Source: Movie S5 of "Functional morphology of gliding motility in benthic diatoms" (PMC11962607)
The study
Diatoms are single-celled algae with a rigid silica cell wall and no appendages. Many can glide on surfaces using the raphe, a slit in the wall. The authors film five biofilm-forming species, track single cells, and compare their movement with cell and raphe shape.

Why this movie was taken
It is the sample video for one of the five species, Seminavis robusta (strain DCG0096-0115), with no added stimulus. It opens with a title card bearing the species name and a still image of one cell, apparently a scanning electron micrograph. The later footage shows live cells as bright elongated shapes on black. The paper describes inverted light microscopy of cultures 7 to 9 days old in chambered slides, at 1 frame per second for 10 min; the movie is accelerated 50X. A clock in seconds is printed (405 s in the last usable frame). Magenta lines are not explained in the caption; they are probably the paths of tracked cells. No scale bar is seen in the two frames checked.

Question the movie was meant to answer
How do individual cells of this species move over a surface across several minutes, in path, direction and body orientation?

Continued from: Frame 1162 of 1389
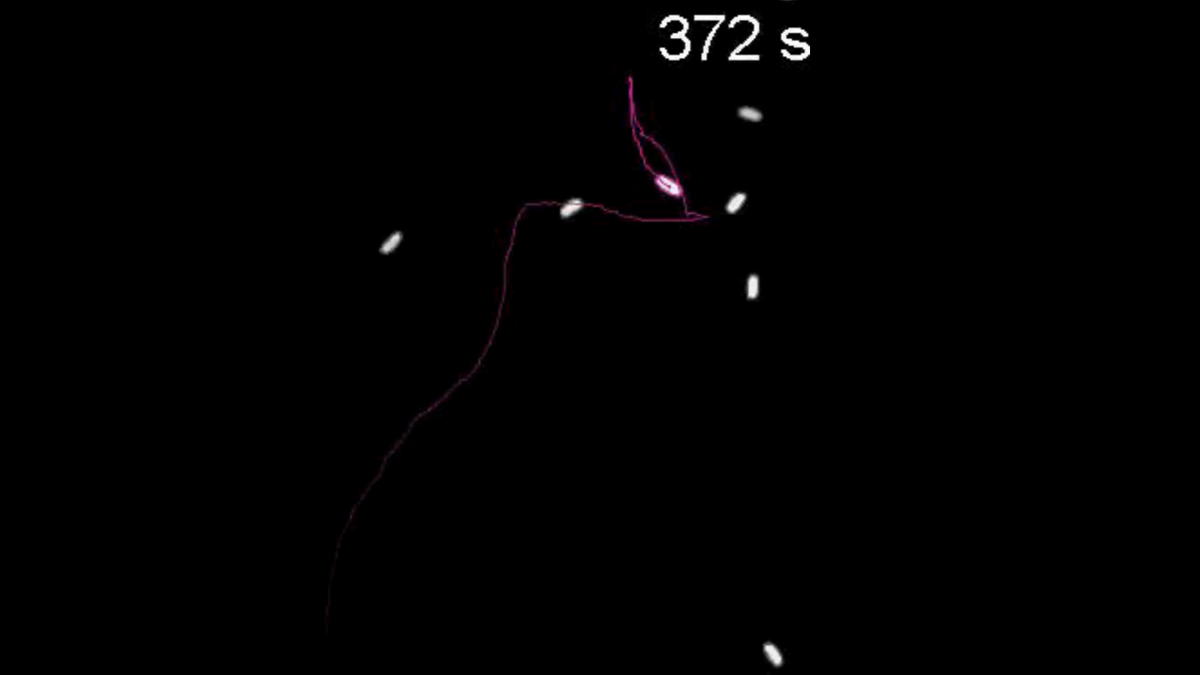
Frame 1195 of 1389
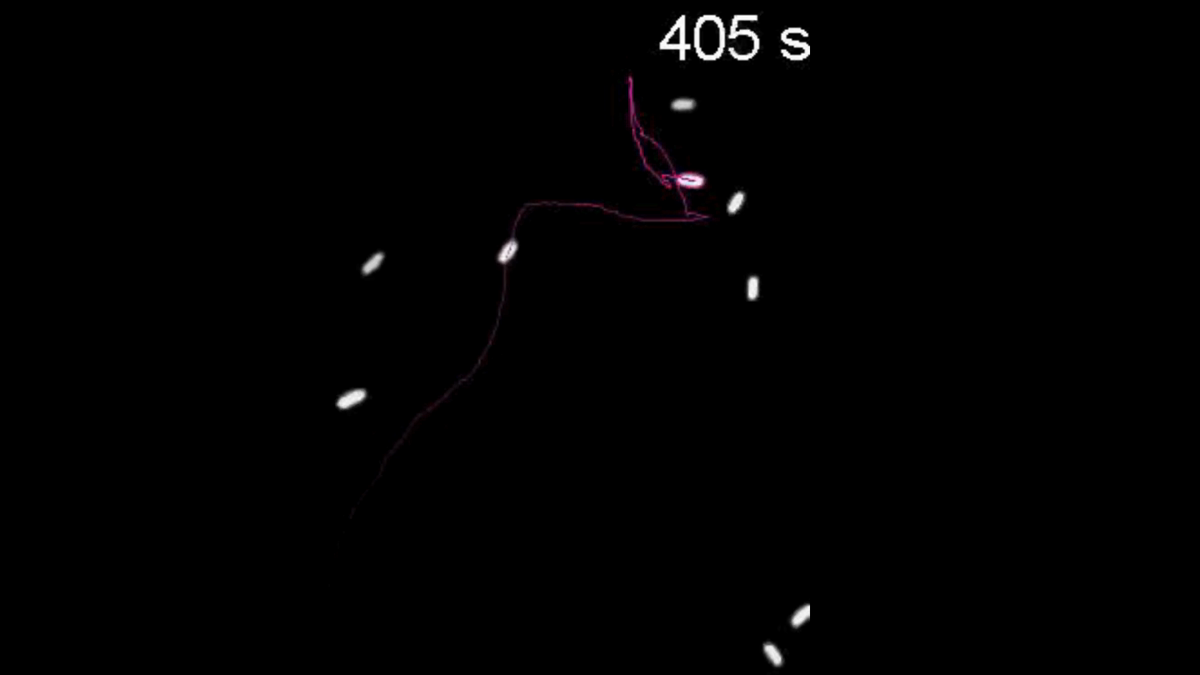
The followed *S. robusta* cell makes another brief reversal, this time as a small three-point turn. It halts its return run, swings about 30–35° counterclockwise while slipping back roughly 5 µm by 384 s, then drives forward about 25 µm along the new axis by 399 s (1.5–2 µm/s) and nearly stops again, short of the resting cell. No other cell touches it, so a short switch of traction combined with unequal pull between raphe branches probably redirects it. The new course crosses its own outward path, so the cell is not retracing its trail here.

To the left, a cell glides lengthwise at about 2 µm/s until 393 s, then backs up roughly the same line without touching a neighbour, supporting spontaneous switching.

The glider near the old path cuts its corner, nearly pauses, then swings about 30° by 405 s to lie across and roughly along it. Trail-following is thus less clearly opposed than I wrote, but one late, imperfect alignment could easily be chance.

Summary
Each *S. robusta* cell is sealed in rigid silica, so it probably glides by pulling adhesive strands along its raphe with internal motors. This model comes from other diatoms; neither strands nor motors are visible here. From 3 s, some cells advanced mostly lengthwise at about 2–6 µm/s while neighbours stayed put, ruling out drift. One rocked about 25° one way and back before 15 s. By 69 s, cells were reversing without turning round, and a touching pair had parted and met again. Long arcs followed (about 400 µm by 219 s). One cell rotated through its reversal near 294 s, another shuttled along roughly one line (474–564 s), and a third probably made a half-turn by 579 s. Passing gliders rarely displaced resting cells.

After the clock restarted, probably in another field, one followed cell arced both ways until 222 s. It then made three reversals with reorientations by 405 s, and later shuttled along one nearly straight line, reversing several more times by 597 s. Steering therefore probably reflects changing traction as well as raphe shape.

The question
The movie partly answers it. *S. robusta* cells alternate runs, pauses, reversals and pivots. Runs are straight or smoothly curved in either sense, with the body axis generally following the path (frames 145, 358, 862–1012). Reversals exchange the leading pole; some retrace the path (703), others diverge (508, 1162). Pivots change orientation with little travel; some swing straight back (148–151), others turn the cell through large angles (724), and some precede a new course (508, 1195). Headings show no common direction.

One traced cell and selected examples cannot give typical speeds, reversal rates or turning bias. The raphe, dorsal side and poles are not resolved in live cells, so how wall shape steers them remains untested.

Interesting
1. Residents and gliders: roughly two dozen cells occupy nearly the same positions and angles at 15, 219 and 585 s. This could reflect firm adhesion, inactive motors or no raphe touching the surface. The persistence is clear, the cause unknown. Side-view imaging, viability staining and gentle flow could separate these.

2. Reorienting reversals: several cells rotate while switching direction, so traction may shift between raphe branches or poles, like a three-point turn. In another raphid diatom, *Craspedostauros australis*, cells switch between one- and two-branch contact, which changes path curvature and often accompanies reversal [PMC13056149]. I am confident of the motion but not the mechanism here. Traction-force or bead imaging with pole tracking, plus mild actin or myosin inhibition, could test it.

3. Cells blurring near others: the trio's upper cell blurs at about 93–108 s before gliding away; a resting cell blurs at 318 s as a glider crosses, then sharpens unmoved; the T-shaped pair's upright member dims from 345 s and recovers by 423 s. Temporary tipping around a retained adhesion is plausible, but overlap or focus could contribute, so confidence is low to moderate. Fast three-dimensional imaging with mucilage labelling could decide.

